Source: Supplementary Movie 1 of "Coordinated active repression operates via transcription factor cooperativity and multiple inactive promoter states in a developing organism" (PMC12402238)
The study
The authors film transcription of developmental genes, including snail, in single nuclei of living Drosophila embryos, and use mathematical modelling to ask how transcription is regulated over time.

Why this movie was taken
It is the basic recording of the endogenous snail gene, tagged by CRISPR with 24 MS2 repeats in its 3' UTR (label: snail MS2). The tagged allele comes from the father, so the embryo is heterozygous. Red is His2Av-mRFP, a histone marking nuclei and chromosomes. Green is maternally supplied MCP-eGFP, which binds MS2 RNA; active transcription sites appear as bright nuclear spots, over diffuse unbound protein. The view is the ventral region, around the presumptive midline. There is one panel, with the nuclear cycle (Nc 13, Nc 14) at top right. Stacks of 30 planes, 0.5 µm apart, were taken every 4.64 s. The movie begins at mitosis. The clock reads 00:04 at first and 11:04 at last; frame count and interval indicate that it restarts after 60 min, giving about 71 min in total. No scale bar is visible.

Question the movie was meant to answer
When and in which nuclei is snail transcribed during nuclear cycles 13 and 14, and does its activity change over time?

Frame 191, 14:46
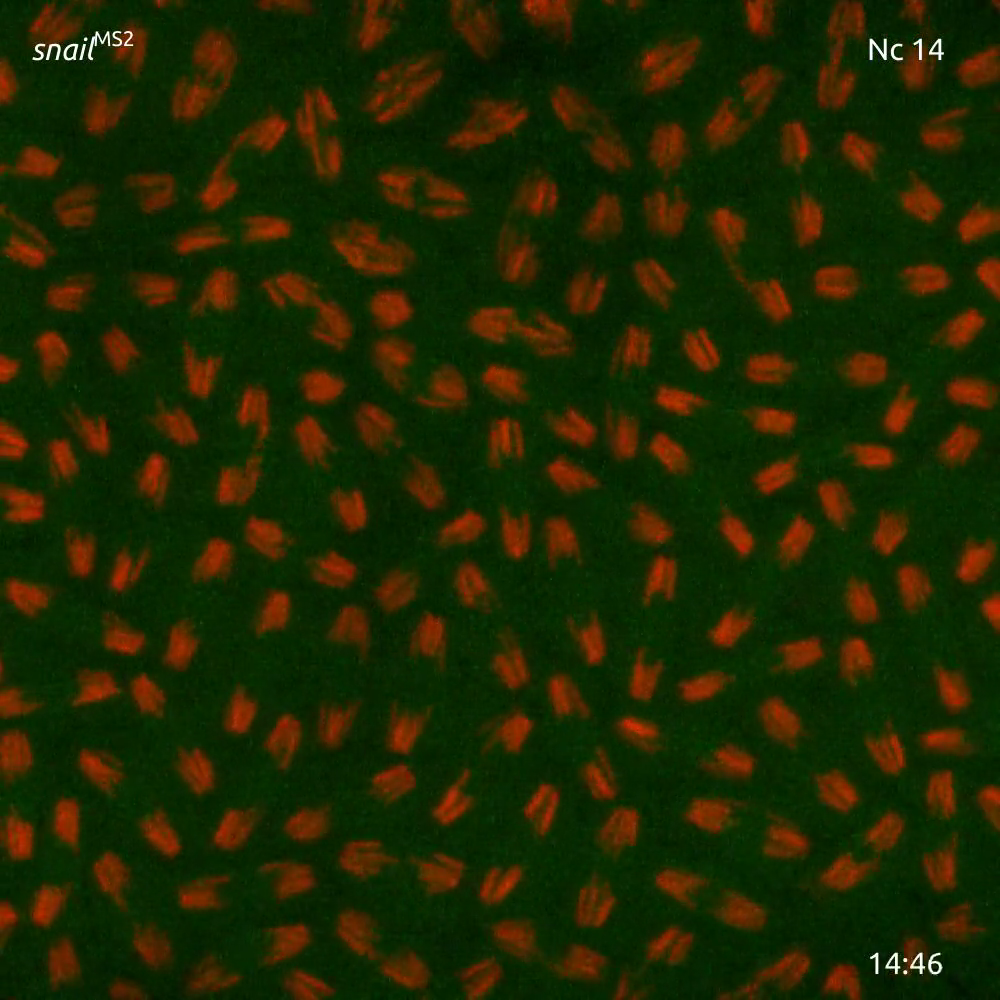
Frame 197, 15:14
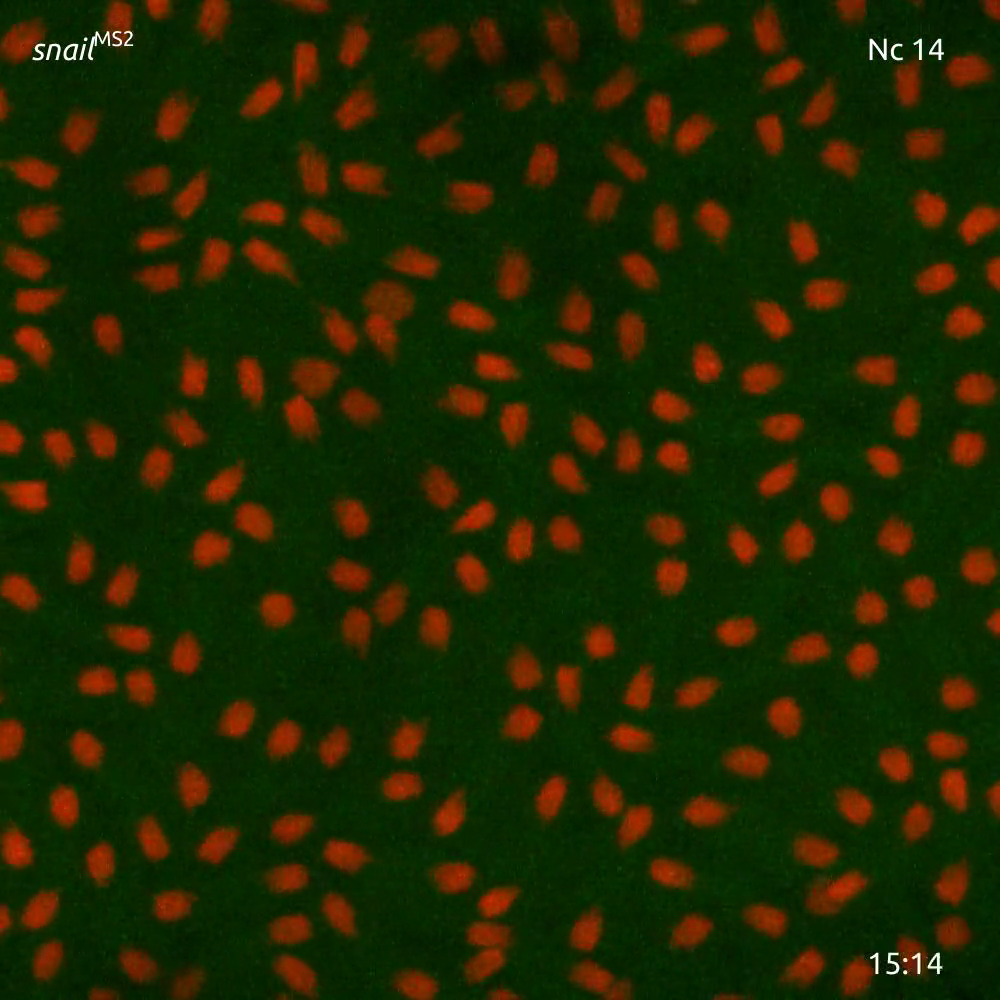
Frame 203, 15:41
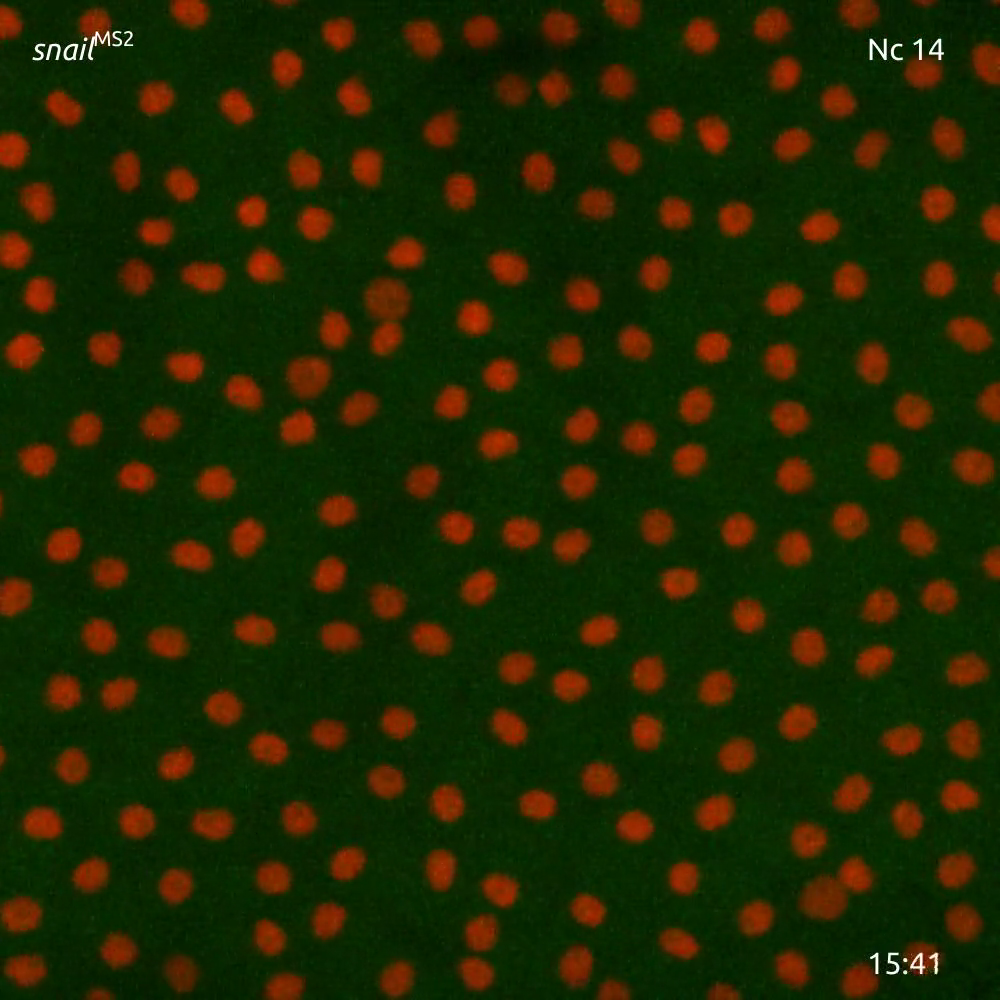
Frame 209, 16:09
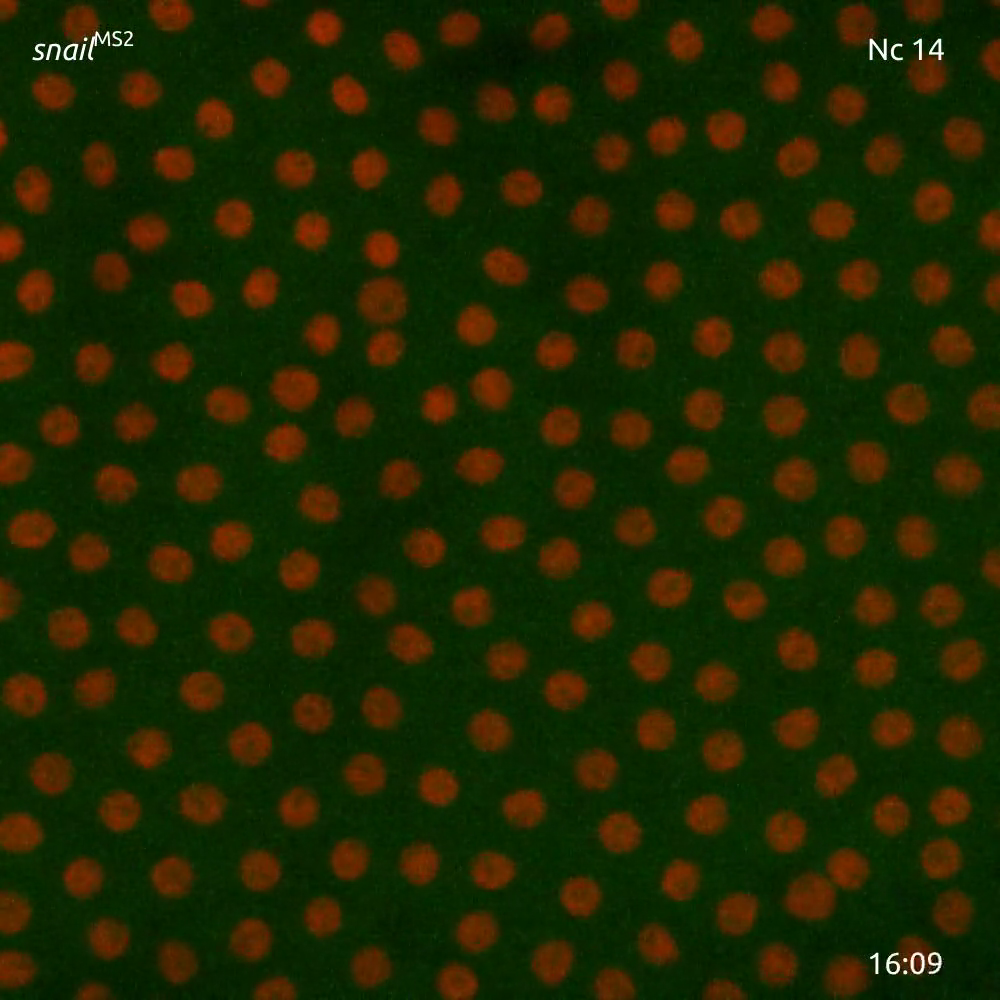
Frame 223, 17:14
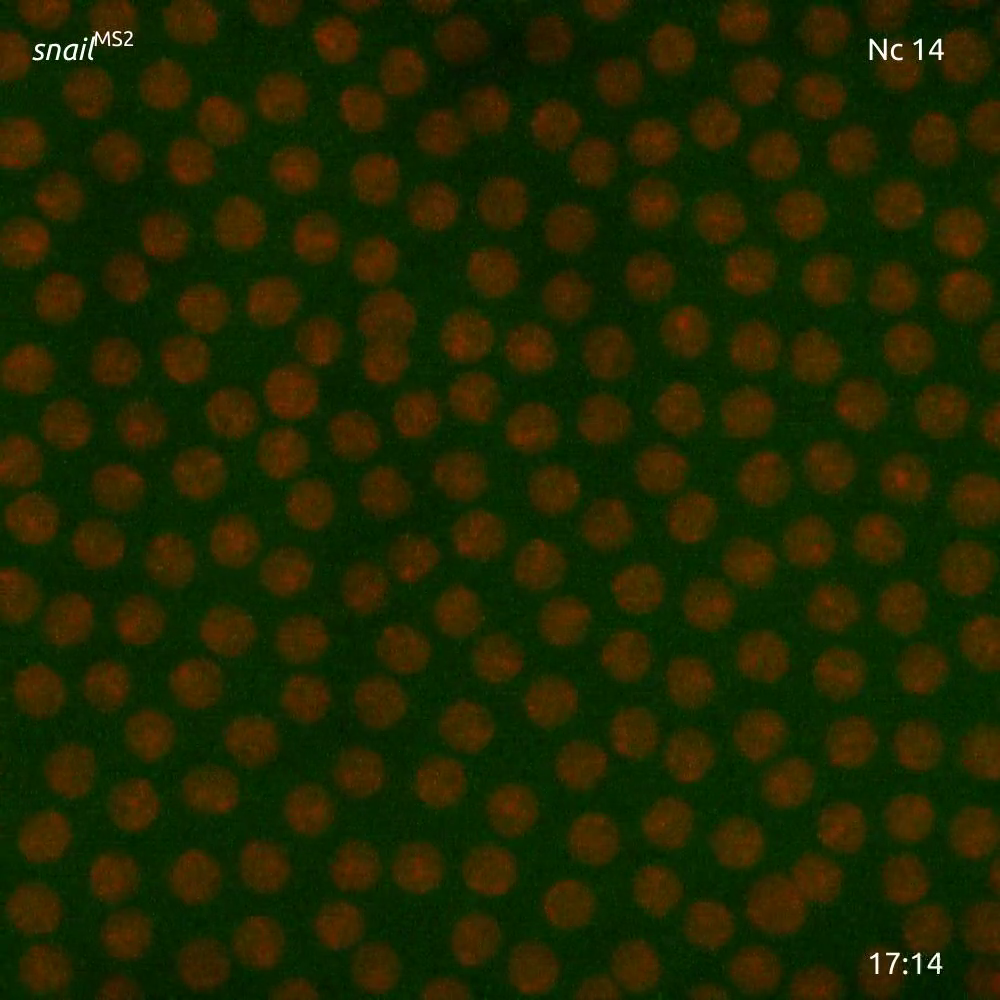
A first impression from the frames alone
Nuclei that skip visible chromosome condensation still appear to respond to mitotic exit, ahead of their neighbours. Frames: while neighbours form threads, plates and anaphase sets, these nuclei stay smooth and show no individual chromosomes. The two in the silent flank are still compact at 14:46. By 15:14 they are larger and dimmer, while normal daughters remain compact until about 16:00. The third returns to view as a large round body at 15:14-15:41. Established knowledge: falling Cdk1 activity drives chromatin opening and nuclear growth in shared cytoplasm. Inference: these nuclei may sense the exit signal although they did not visibly execute entry, perhaps because they kept an envelope and need not rebuild one before importing protein. Blur from changing depth is the main alternative.

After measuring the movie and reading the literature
Undivided fly nuclei loosen before dividing neighbours
In one fly embryo, two of three nuclei that failed to divide could be seen loosening their packed DNA a little under a minute before the new neighbouring nuclei did, and at least two of the same three did so one cycle earlier, when they had been dense, ragged masses.

Two things limit this report: the movie is a flat projection, so volume cannot be measured, and no envelope, spindle or kinase marker was filmed.

Three nuclei in one embryo do not divide at the mitosis between cycles 13 and 14. Early opening is visible in 2 of the 3. A and B, side by side in the quiet flank, stay smooth and compact while neighbours form threads and plates. Soon after the neighbours split, they open: B grows from 916 to 1373 px and dims from 113 to 95 between frames 191 and 199, and A dims from 112 to 89 by frame 195. Separated daughters do the reverse, becoming denser until about frame 201 and opening from 203-207. The lead is about 45 s. C had left view and came back already enlarged, so its opening was not seen.

Focus is a weak explanation, because the paper calls its images maximum projections and B's total red rose while its density fell. But the totals are not clean: A's dipped while a daughter touched it, and B's rise may mean that it moved or that a neighbour was included. A change of shape along depth remains possible.

The first reader suggested that early opening reflects a kept envelope. The start of the movie speaks against that as the cause. All three nuclei are then dense, ragged masses that never separate and re-form as single bodies. A and C, 2 of 3, open early there with steady totals; B is unclear because a neighbour interferes. The recording begins after mitotic entry, so envelope breakdown was not seen at that mitosis either. At the second mitosis free MCP-GFP rises less over A and B than over normal nuclei at entry, which favours a kept envelope then, though lack of a spindle or bleed-through could do the same.

My inference is that a shared exit signal relaxes all chromatin, while separating sisters are held compact by anaphase compaction and the central spindle. A published Aurora B gradient delays decondensation in Drosophila cells and would fit. After its first step, B pauses and then grows with the daughters, so its later growth is not early.

No undivided nucleus was seen in the sampled frames of five other movies. The source text, Figs 1 and 2 and the searched supplements do not mention it; Figs 3-6 were not opened. Failed syncytial divisions are known. I did not find this early opening in a limited search. It is a small natural experiment that needs a lamin or import marker with a Cdk1 sensor.

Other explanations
1. Retained envelope (first reader), about 0.25. FOR: smooth, thread-free chromatin at the second mitosis; MCP-GFP over normal nuclei reaches 1.19-1.21 of surroundings at frames 147-155, over A and B 1.12-1.16; at 163-167 it is 1.06/1.09 against 1.14. AGAINST: A and C also opened early from dense masses at the first exit; from about frame 183 the gap is small or absent; having no spindle, smaller size, depth or red bleed-through could produce it.
2. Depth or shape change, about 0.15. The paper calls its images maximum projections (Fig. 1b), which weakens simple defocus. Sinking should lower the total; B's rose. A's total did dip at 195-201, but a daughter touched it and it recovered by 203. C certainly moved in depth. Flattening along depth is not excluded.
3. Higher DNA content alone: explains larger size, but not thinning while daughters become denser.
4. Overlap with a neighbour: affects A from frame 195-197, C from 197 and B at the first exit; it does not easily explain the drop in mean of B at the second exit.
5. Dying nuclei swelling at random: unlikely, because A and B change within about 10 s of each other near local anaphase.

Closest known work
Nearest opened: PMC6706241 (passages; cites Afonso et al. 2014). In Drosophila and human cells, mitotic exit depends on cyclin B loss and a central-spindle Aurora B gradient that delays decondensation when chromosomes are incompletely separated. Same: decondensation timing linked to separation. Differs, and left as new: chromatin that did not separate at all opens before, not after, its separated neighbours in shared cytoplasm (2 of 3 nuclei per exit).
PMC13197460 (opened in passages): failed divisions and loss of sister nuclei from the Drosophila cortex. Same: failed syncytial divisions. Differs: telophase delay and paired loss; no early opening in the passages read.
Not opened, abstracts only: PMC5374399 (fused nuclei, ploidy and nuclear size), PMC3566930 (mitotic asynchrony with reduced MOF), PMC4331435 (ER cycle and cyclin A).
Older nuclear-fallout studies are recalled only.

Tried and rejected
C as a timing case at the second exit: out of view. B as a clean case at the first exit: its total jumps and tracking fails. A's trace in a check after frame 197 jumped to a daughter; a check used, with its dip reported. First neighbour comparison crashed. First-exit tracks of A and B in a check had wrong start points; redone in a check. Large-dim search in movies 2 and 3: unreliable because of the mitotic wave, noise and display saturation. MCP-GFP as an envelope test: suggestive only. Total red as DNA content: not trusted in a projection. Could not be run: volume, envelope, spindle and Cdk1 tests.

